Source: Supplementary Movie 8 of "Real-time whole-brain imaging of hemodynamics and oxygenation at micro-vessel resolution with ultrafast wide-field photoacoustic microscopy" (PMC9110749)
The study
The authors built a fast polygon-scanning photoacoustic microscope and used it to film blood vessels over the whole cortex of living, isoflurane-anaesthetised C57BL/6 mice through a cranial window, during low oxygen, a vasodilator drug, or stroke.

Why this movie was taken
It belongs to the stroke experiment. The left carotid artery was permanently tied and the right one clamped for about 9 min, then released. Spreading depolarization (SD) waves are travelling waves of neuronal and glial depolarization; the on-screen title says the period shown includes one. There is one top-view panel. Grey is the original vasculature image, from light absorbed by haemoglobin at 532 nm. The red-to-yellow overlay marks change in that signal's intensity; no colour scale is visible. The printed clock (min:sec) runs from 01:06 to 02:09; its zero point is not stated. Scale bar 1 mm. Which side of the image is the animal's left is not labelled.

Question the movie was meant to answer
Does the vessel signal change during an SD wave, and if so where and when?

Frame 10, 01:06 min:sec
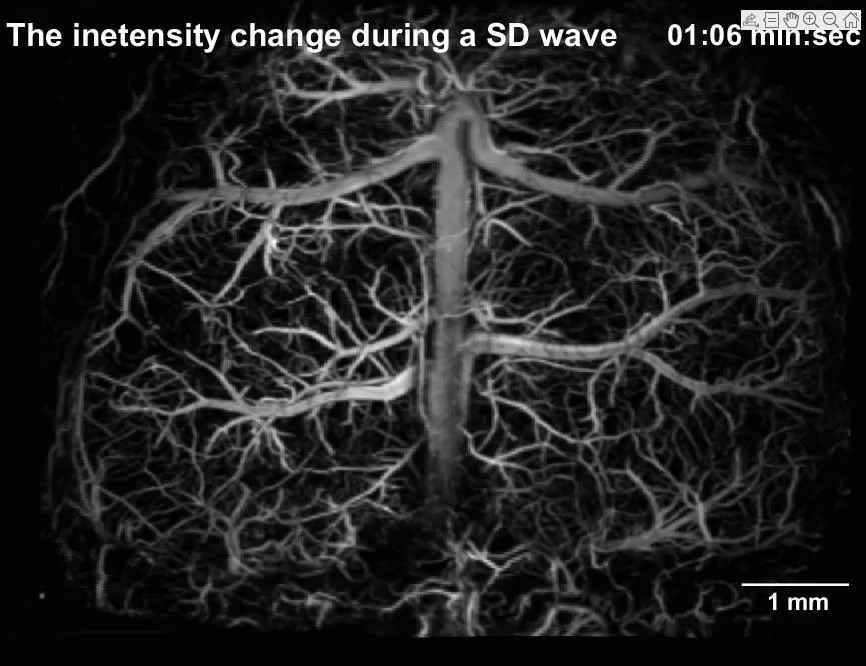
The mouse cortex is supplied by pial arteries that branch over its surface and send arterioles down into the tissue. Blood returns through surface veins to the large dural sinuses, here the broad midline vessel, probably the superior sagittal sinus, and the thick trunks joining it from each side. At 532 nm oxy- and deoxyhaemoglobin absorb similarly, so the signal mainly reports how much haemoglobin each vessel holds, not flow or oxygenation. The authors describe the overlay as marking a fall in that signal as vessels constrict.

Normally, active neurons and astrocytes adjust arteriolar tone to match supply to demand. Carotid occlusion starves the ion pumps of energy. In other work, cells then depolarize, releasing potassium and glutamate that recruit their neighbours, and the wave creeps across cortex at 2–4 mm/min (PMC3610342). Healthy arterioles typically dilate as it passes; in ischaemic tissue the early drop in flow can override that, a response called spreading ischaemia (PMC9259535). The movie asks whether vessel haemoglobin follows such a wave.

At this moment no vessel carries overlay, so no loss of signal is flagged in either hemisphere. Large veins and fine branches on both sides still contain blood, but that does not prove they are normally perfused. The authors' related movies place all five SD waves after the right clamp was released, so the side with the tied carotid should be the more vulnerable.

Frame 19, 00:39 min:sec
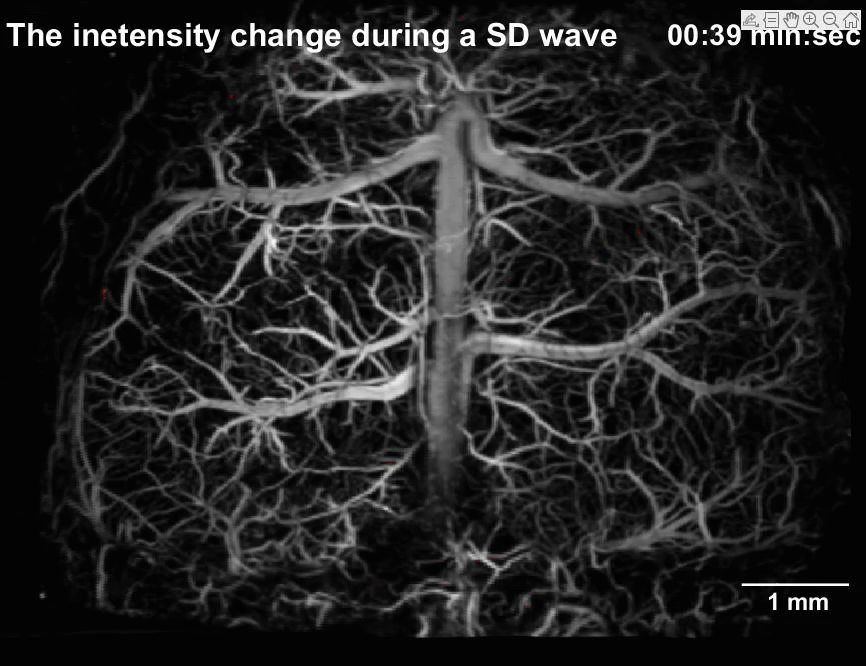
The cortical vessels hold a nearly steady blood content over these 27 s, with no travelling vascular response. The sinus, its tributary veins and the fine pial branches keep their haemoglobin signal to within a few per cent on both sides. The few faint overlay specks now present, one near a lateral vein and others scattered across both hemispheres, do not join into a front or follow a vessel, so they are most likely measurement fluctuation. One fine segment, between the tips of a lateral and a medial venous tree, is the exception: its signal slips by about a third, still too little to be flagged, so local tone or filling may already be changing there.

At the 2–5 mm/min typical of SD in other work, a wave would cover roughly 1–2 mm in this time. A strong haemodynamic response should therefore have swept a recognisable band of vessels. Probably the wave has not yet reached the imaged cortex, although depolarization that has not yet altered vessel tone cannot be excluded.

The clock is counting down, so this stretch may be a baseline before a reference event whose identity is not stated.

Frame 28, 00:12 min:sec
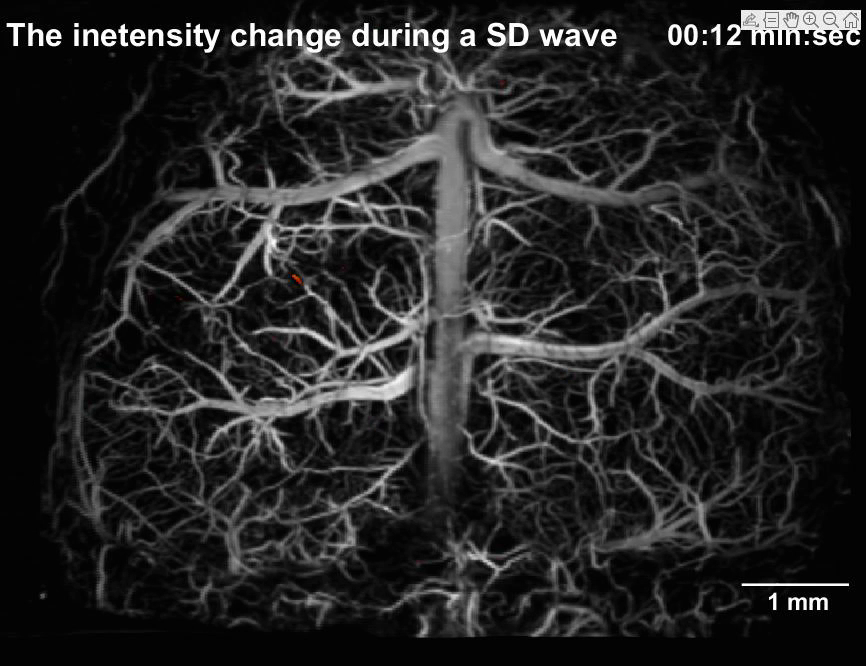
One fine cortical vessel segment is losing haemoglobin locally, while the rest of the network on both sides shows no sustained change. The segment, roughly 0.2 mm long, lies between the tips of a lateral and a medial venous tree. Its signal has slid steadily since the start to about half, passing the overlay's threshold near clock 00:27, and the flag then stayed in place and strengthened to 00:12. That smooth decline makes random fluctuation unlikely, unlike the scattered specks that come and go.

The segment is probably narrowing, or losing red cells as its feeding pressure falls, although a small sideways or depth shift of so fine a vessel could also dim it. A typical SD would advance roughly 0.5–1.2 mm in 15 s, yet neighbouring vessels are not recruited, and a decline spread over tens of seconds is slower than a passing front would give. This is therefore not a recognisable wave; an early focal constriction in a poorly supplied branch is possible.

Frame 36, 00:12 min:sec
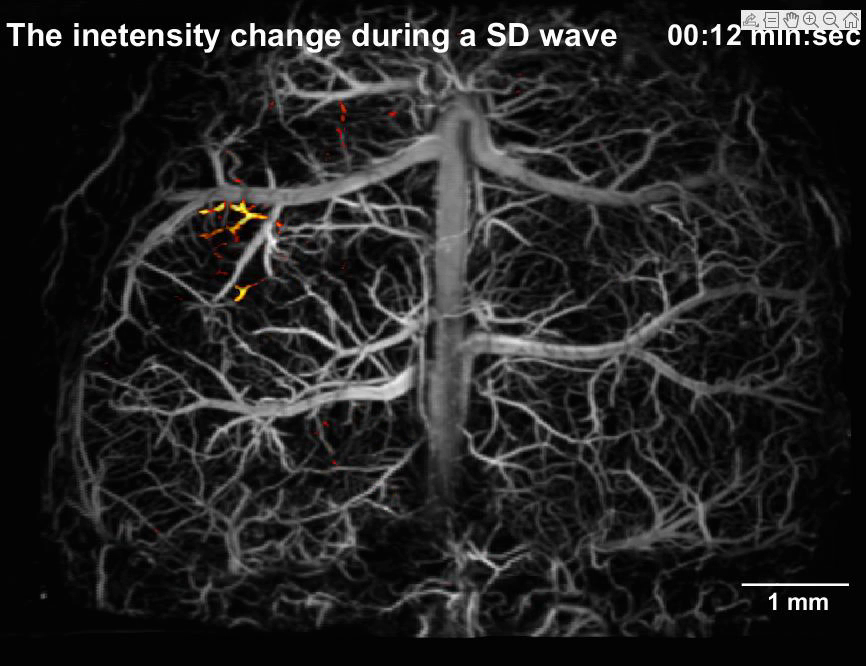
Small vessels in one hemisphere have begun a strong, clustered constriction, the first vascular sign of the SD wave. The clock counts down to zero and then up, so this interval spans about 24 s. Around zero, faint changes arise beside a large lateral vein. By +3 s several fine branches there are recruited, and by +6 to +9 s they are intense. Just before each is flagged, its haemoglobin signal has already dropped by about a fifth, while vessels opposite hold steady, so these vessels are emptying or narrowing, not dilating. A winding vessel across the vein changes from +6 s but has largely faded by +12 s, as another branch about 0.7 mm further back joins. This spread, roughly 5 mm/min, fits SD, though two clusters give only a rough speed.

The authors' close-up movie names this same patch as the origin of all five SD waves, on the side whose veins lost oxygen after the left carotid was tied. Potassium released by depolarizing cells probably constricts arterioles, as proposed for spreading ischaemia (PMC9259535). The large veins keep their signal, which fits a response in small vessels.

The opposite hemisphere shows only specks. Weaker marks in front and near the midline flicker and may be separate. The earlier focal segment faded around zero, about 1 mm from this cluster, so it probably was not the wave's origin.

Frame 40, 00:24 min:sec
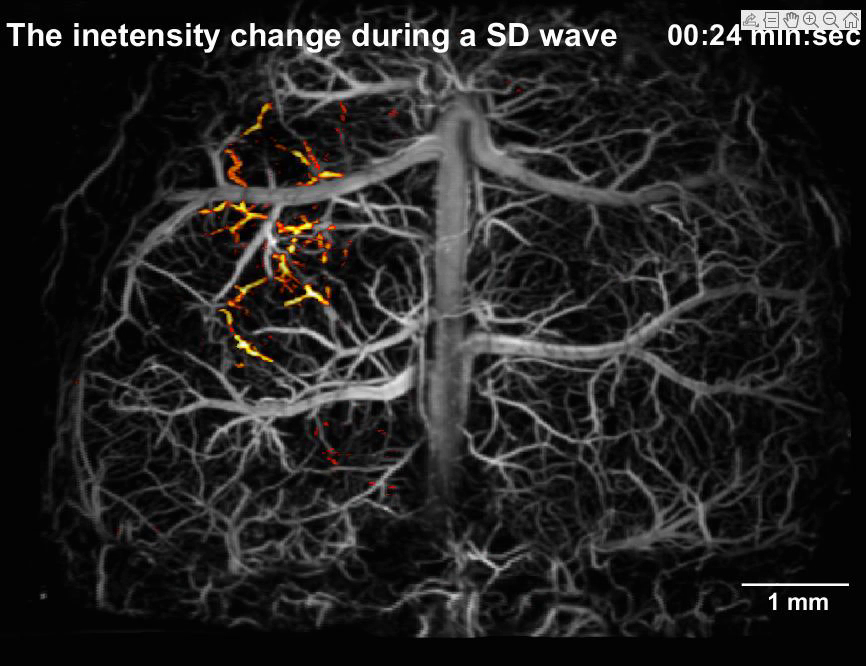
The SD-like constriction is now spreading through one hemisphere, recruiting small vessels forward, backward and toward the midline from the patch where it began. By +15 s a second cluster joins on the medial side of the draining vein. Branches ahead of the large lateral vein follow by +18 s, and a posterior branch is recruited stretch by stretch at +21 and +24 s. Each edge advances roughly 0.6–0.8 mm in 12 s, about 3–4 mm/min, which strengthens the SD reading. Vessels lose up to about 30% of their haemoglobin signal in the few seconds before they are flagged.

The response crosses separate venous territories, and conducted vasomotor signals in other work travel far faster, about a millimetre per second. Depolarizing tissue, passing potassium and glutamate from cell to cell, is therefore the likelier carrier. Little spreads laterally, perhaps because that tissue does not depolarize or its vessels react too weakly; the wave starts within view, so a lateral entry is not needed.

The first-recruited branches stay flagged, with only slight weakening, so constriction outlasts the front's passage. The winding vessel ahead of the vein returned strongly by +18 s, so its earlier fading was not recovery. Large veins and the opposite hemisphere remain uninvolved.

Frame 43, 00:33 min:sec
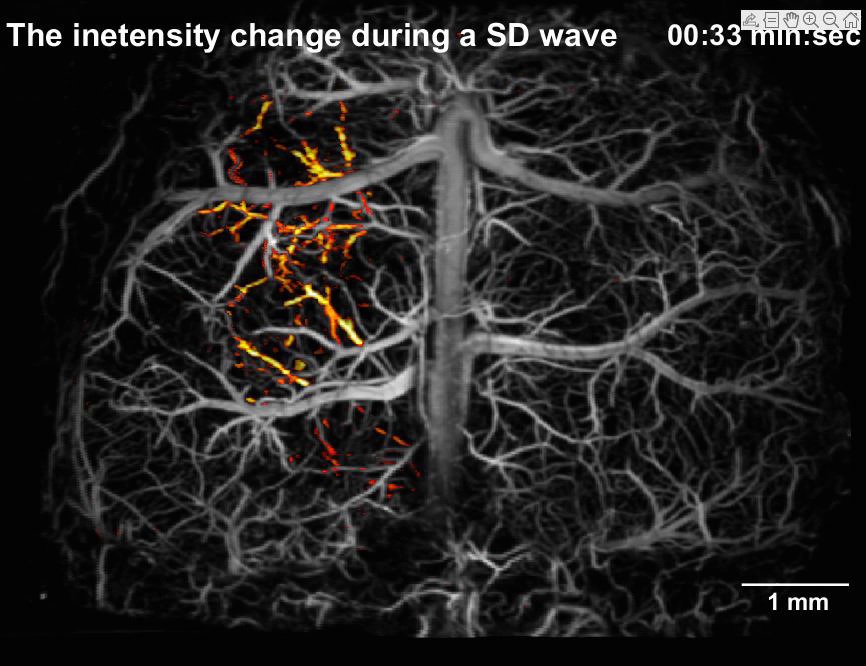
The SD-like constriction keeps moving backward and toward the midline. A forked vessel behind the central cluster changes mainly at its near end at +24 s. An isolated stretch appears ahead at +27 s, the gap fills by +30 s, and by +33 s the change reaches the medial venous tree. The loss of signal itself runs the same way along this vessel, near end first and far end last. This advance, and that of the posterior branch toward the rear vein, is about 0.4–0.5 mm in 9 s, or 3 mm/min. Such stepwise recruitment favours vessels responding to the depolarizing tissue around them over blood simply carrying the change downstream.

The winding vessel ahead of the large lateral vein weakens, and the posterior branch loses most of its first-recruited end by +33 s. Both losses are brief or partial, so they may reflect tone hovering near the detection threshold instead of recovery.

The forked vessel carries better-oxygenated blood than the vein it meets in the authors' oxygenation movie, so it is probably an arteriole passing beneath, though a tributary is not excluded. Faint marks behind the rear vein alternate between strong and weak from one frame to the next, as scan jitter would, and are not good evidence of a separate response. The opposite hemisphere still shows only specks.

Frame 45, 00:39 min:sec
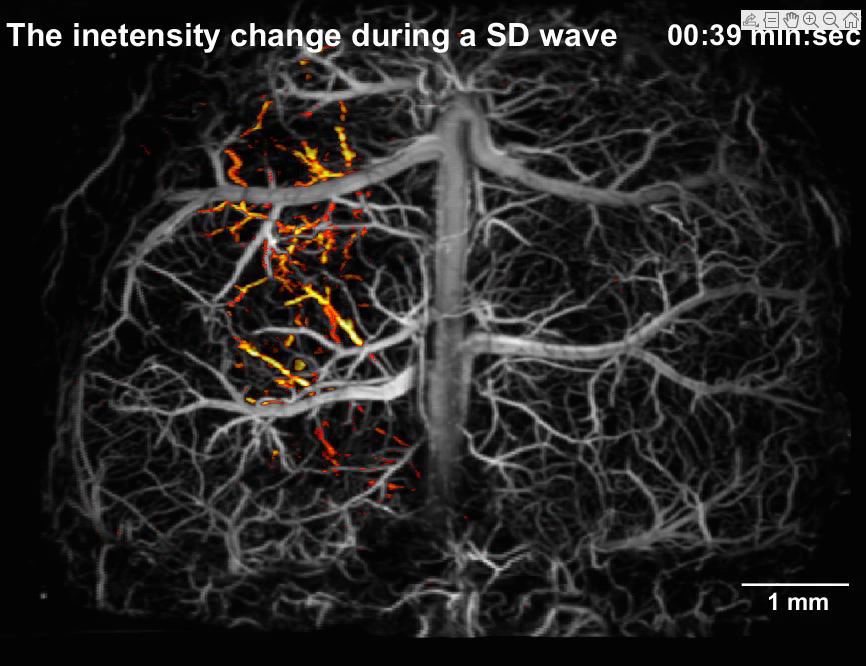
The SD-like constriction now persists more than it spreads: newly flagged vessel area falls to less than half of what it was a few seconds ago. The front is probably passing beneath the rear vein, or through tissue where vessels react too weakly to be flagged. New recruitment is small: fine vessels along the near edge of the rear vein extend their change, and isolated spots appear about 0.4 mm ahead of the most forward branches. A stretch in line with the forked vessel, beyond the medial venous tree, is flagged at +36 s but mostly lost by +39 s. If real, that continuity hints at an arteriole passing beneath the vein rather than a tributary ending there.

The central cluster and the forked vessel hold their full change, and the winding vessel is strong again, so no vessel group is yet recovering. This fits other work, in which vascular effects outlast the depolarization. The marks behind the rear vein still flicker. The opposite hemisphere remains uninvolved.

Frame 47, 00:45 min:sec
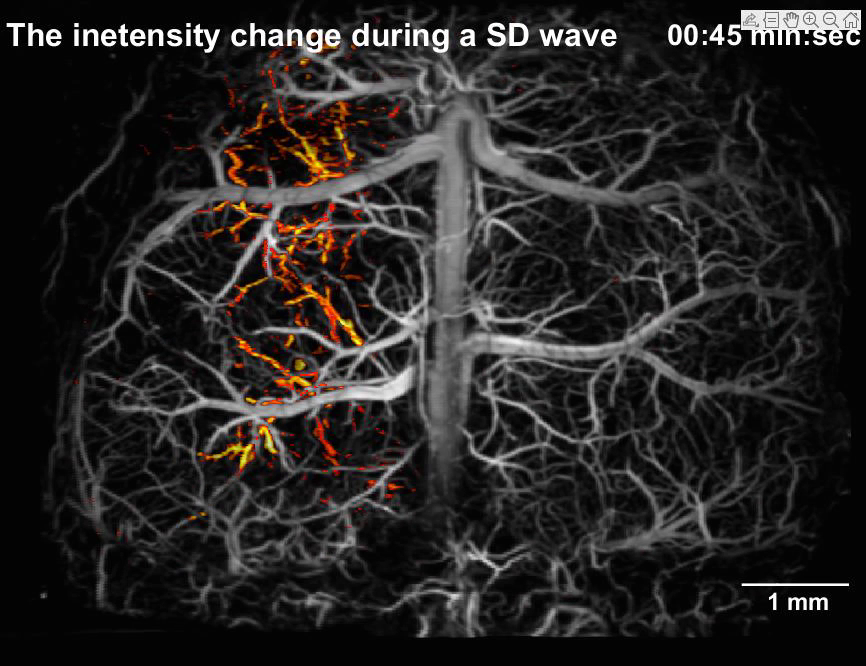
The depolarization probably did not stall: its vascular response has now crossed the rear vein and recruited a fresh group of branches behind it. Those branches show only faint overlay at +42 s, although their near ends have already lost about a third of their haemoglobin signal, and are strong by +45 s, about 0.5 mm beyond the vessels flagged along the vein's near edge at +39 s. That is roughly 5 mm/min, at the upper end of the usual SD range. The vein trunk itself keeps its signal, which fits a wave passing through the cortex beneath it and acting on smaller vessels. The new branches fan into that vein, so some may be venous tributaries whose blood content follows upstream arteriolar constriction.

Behind the front, the forked vessel and the posterior branch stay about as strongly changed as before, so recovery has not begun there. Many faint, short stretches also appear among the most forward branches, nearly doubling the flagged area there. They could be small vessels joining, but their mostly parallel alignment makes slight tissue movement or scan jitter possible. The opposite hemisphere remains uninvolved.

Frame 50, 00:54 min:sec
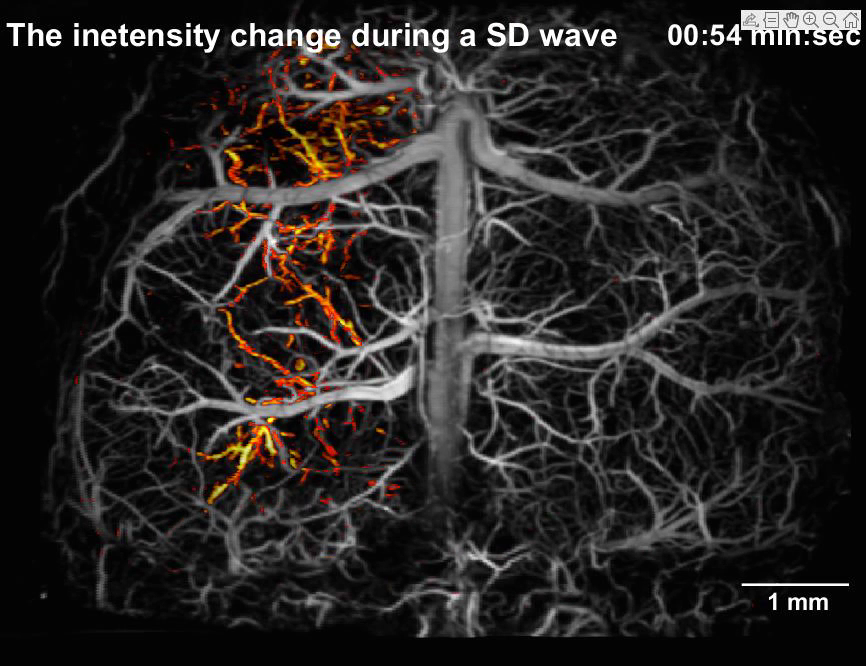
The SD-like constriction continues backward through the cortex behind the rear vein, at a pace consistent with a depolarization wave. The branches fanning from that vein, limited to their near stretches at +45 s, are flagged out to a posterior-lateral tip by +51 s, about 0.4 mm further, or roughly 3–4 mm/min; they hold there at +54 s. The signal falls in each stretch shortly before it is flagged, nearest the vein first. If these are venous tributaries, the change has spread against their drainage. Blood carrying it downstream is therefore unlikely, and a signal from the depolarizing tissue around them fits better.

The posterior branch has regained its first-recruited end by +48 s and is now flagged along almost its whole length. Its tone probably remains altered or fluctuates near the detection threshold.

The most forward branches gain dense short stretches between them, reaching toward the midline. Fine vessels may be joining there, though their parallel alignment still allows for movement. The central cluster persists, and the opposite hemisphere shows no organised response.

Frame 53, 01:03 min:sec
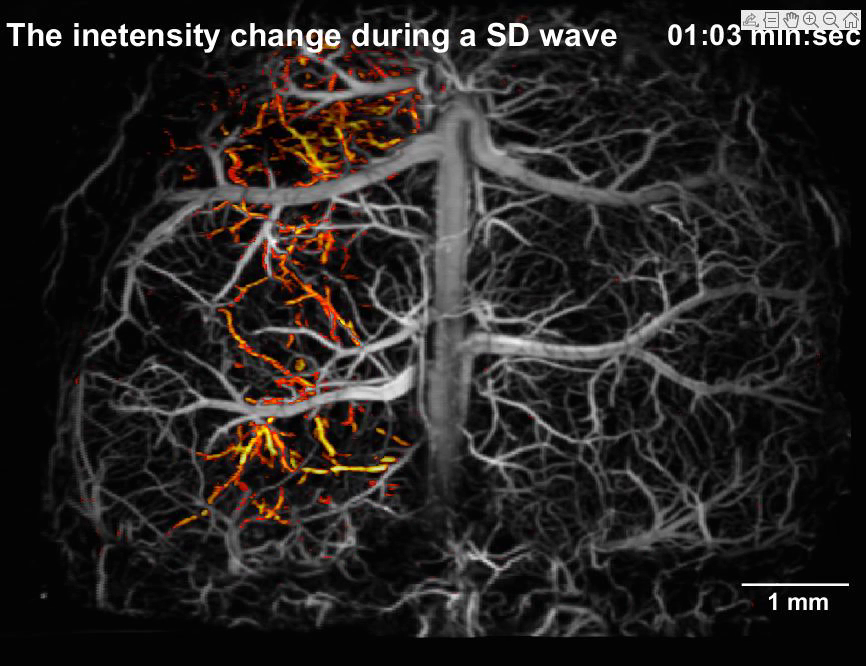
The SD-like constriction is now occupying the rear cortex on two scales, a creeping front and faster changes along individual vessels. A vessel running across toward the midline behind the rear vein, only thinly flagged at +54 s, is strong over almost 1 mm by +57 s. The posterior-lateral branch lengthens by about 0.4 mm in the same 3 s, then stops. These flags outpace a typical SD front, but the transverse vessel had already lost roughly a third of its signal by +54 s, so part of the apparent jump is many stretches crossing the display threshold together. The depolarization may also have met this vessel nearly broadside, or constriction may have been conducted along the vessel wall, so local tissue signals need not act alone.

Farther back, a small cluster that was faint at +57 and +60 s becomes strong at +63 s, fitting gradual tissue recruitment.

The forked vessel is still changed along most of its length, though somewhat weaker. The most forward response now reaches close to the midline without an organised counterpart opposite, as expected if depolarization spreads through continuous grey matter and stops at the fissure.

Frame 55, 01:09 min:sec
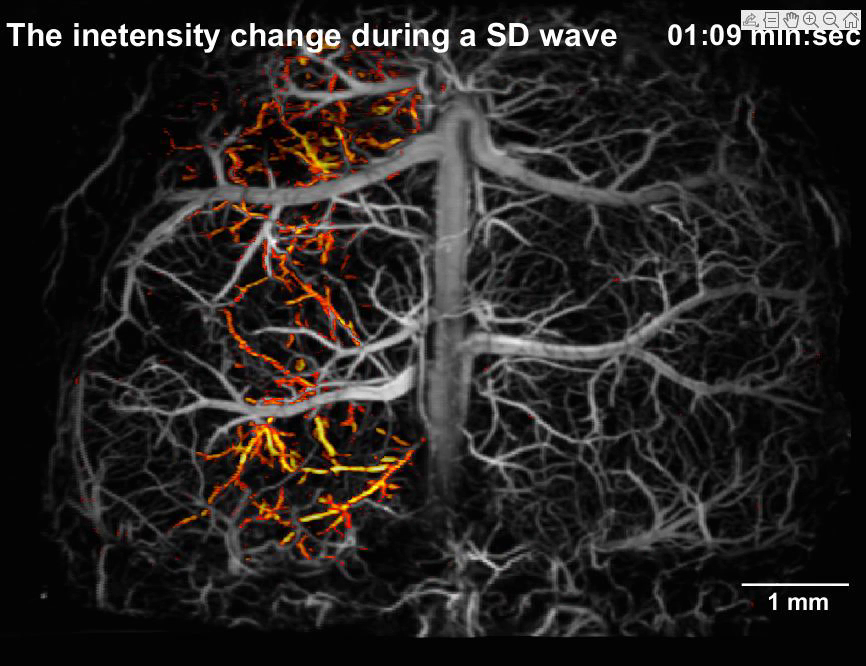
The SD-like constriction has jumped a step further back, recruiting a long vessel that slants from the midline into the rear cortex. Its overlay is confined to a few faint marks through +66 s, then covers about 1.4 mm by +69 s, along with short side branches and small vessels just behind it. Beneath the overlay the vessel keeps about 90% or more of its signal to +63 s, then by +66 s has lost about a third at its medial end and more than half at its lateral end. The whole length therefore dims within one or two frames, far faster than a depolarization front, and slightly more at the end away from the midline. However, this group lies about 0.3–0.8 mm behind the transverse vessel, which became strong 12 s earlier, giving roughly 1.5–4 mm/min across the tissue.

A slow front probably reached the vessel's territory, then tone fell into line along much of its length, by conducted signalling or because the front met the vessel broadside. It runs toward the sinus and may be a draining vein, in which case its haemoglobin could fall because inflow upstream is cut, not because it constricts itself.

Most vessels recruited earlier remain changed, although the forked vessel is weakening. The opposite hemisphere still shows only specks.

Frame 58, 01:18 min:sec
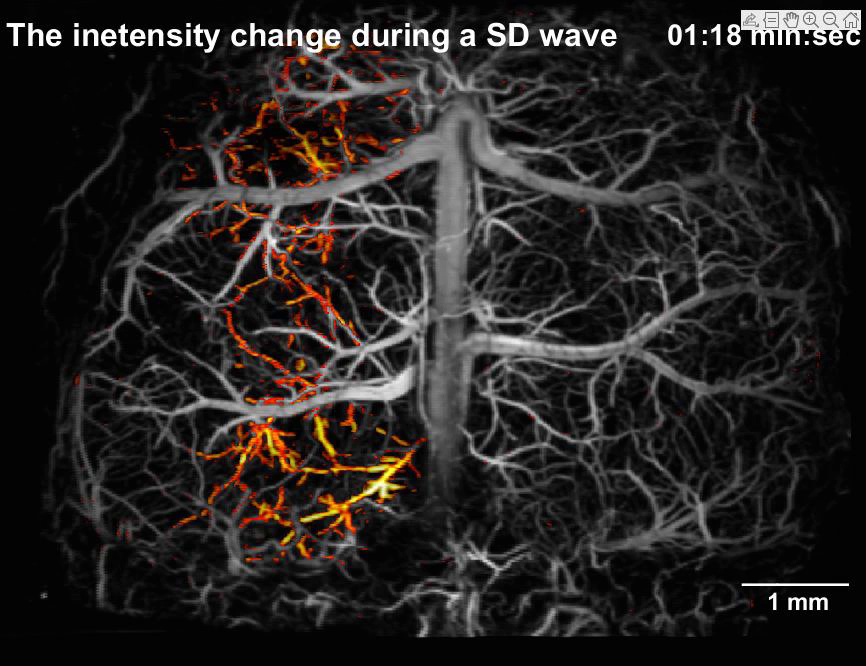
The SD-like constriction is deepening in the rear cortex more than it is spreading, while the total flagged area has passed its peak at +69 s. The medial half of the long slanting vessel, only moderately flagged at +69 s, strengthens through +72 s to become the most intense change so far by +75 s, then holds. It therefore keeps losing haemoglobin for several seconds after onset, as expected if vasoactive signals build up or a vein follows slower changes upstream.

A typical front would move 0.3–0.75 mm in 9 s, yet only a few short stretches join, about 0.3–0.5 mm behind this vessel. The wave may be reaching the rear limit of this cortex, or the vessels beyond may respond too weakly.

Forward branches near the midline fade steadily, leaving sparse fragments by +78 s, and the central cluster and forked vessel also weaken, more gently. Vessels are probably beginning to relax where the wave passed first, although the cluster at the origin holds on, so local differences also matter; less tissue movement could explain part of the forward fading. The opposite hemisphere remains uninvolved.

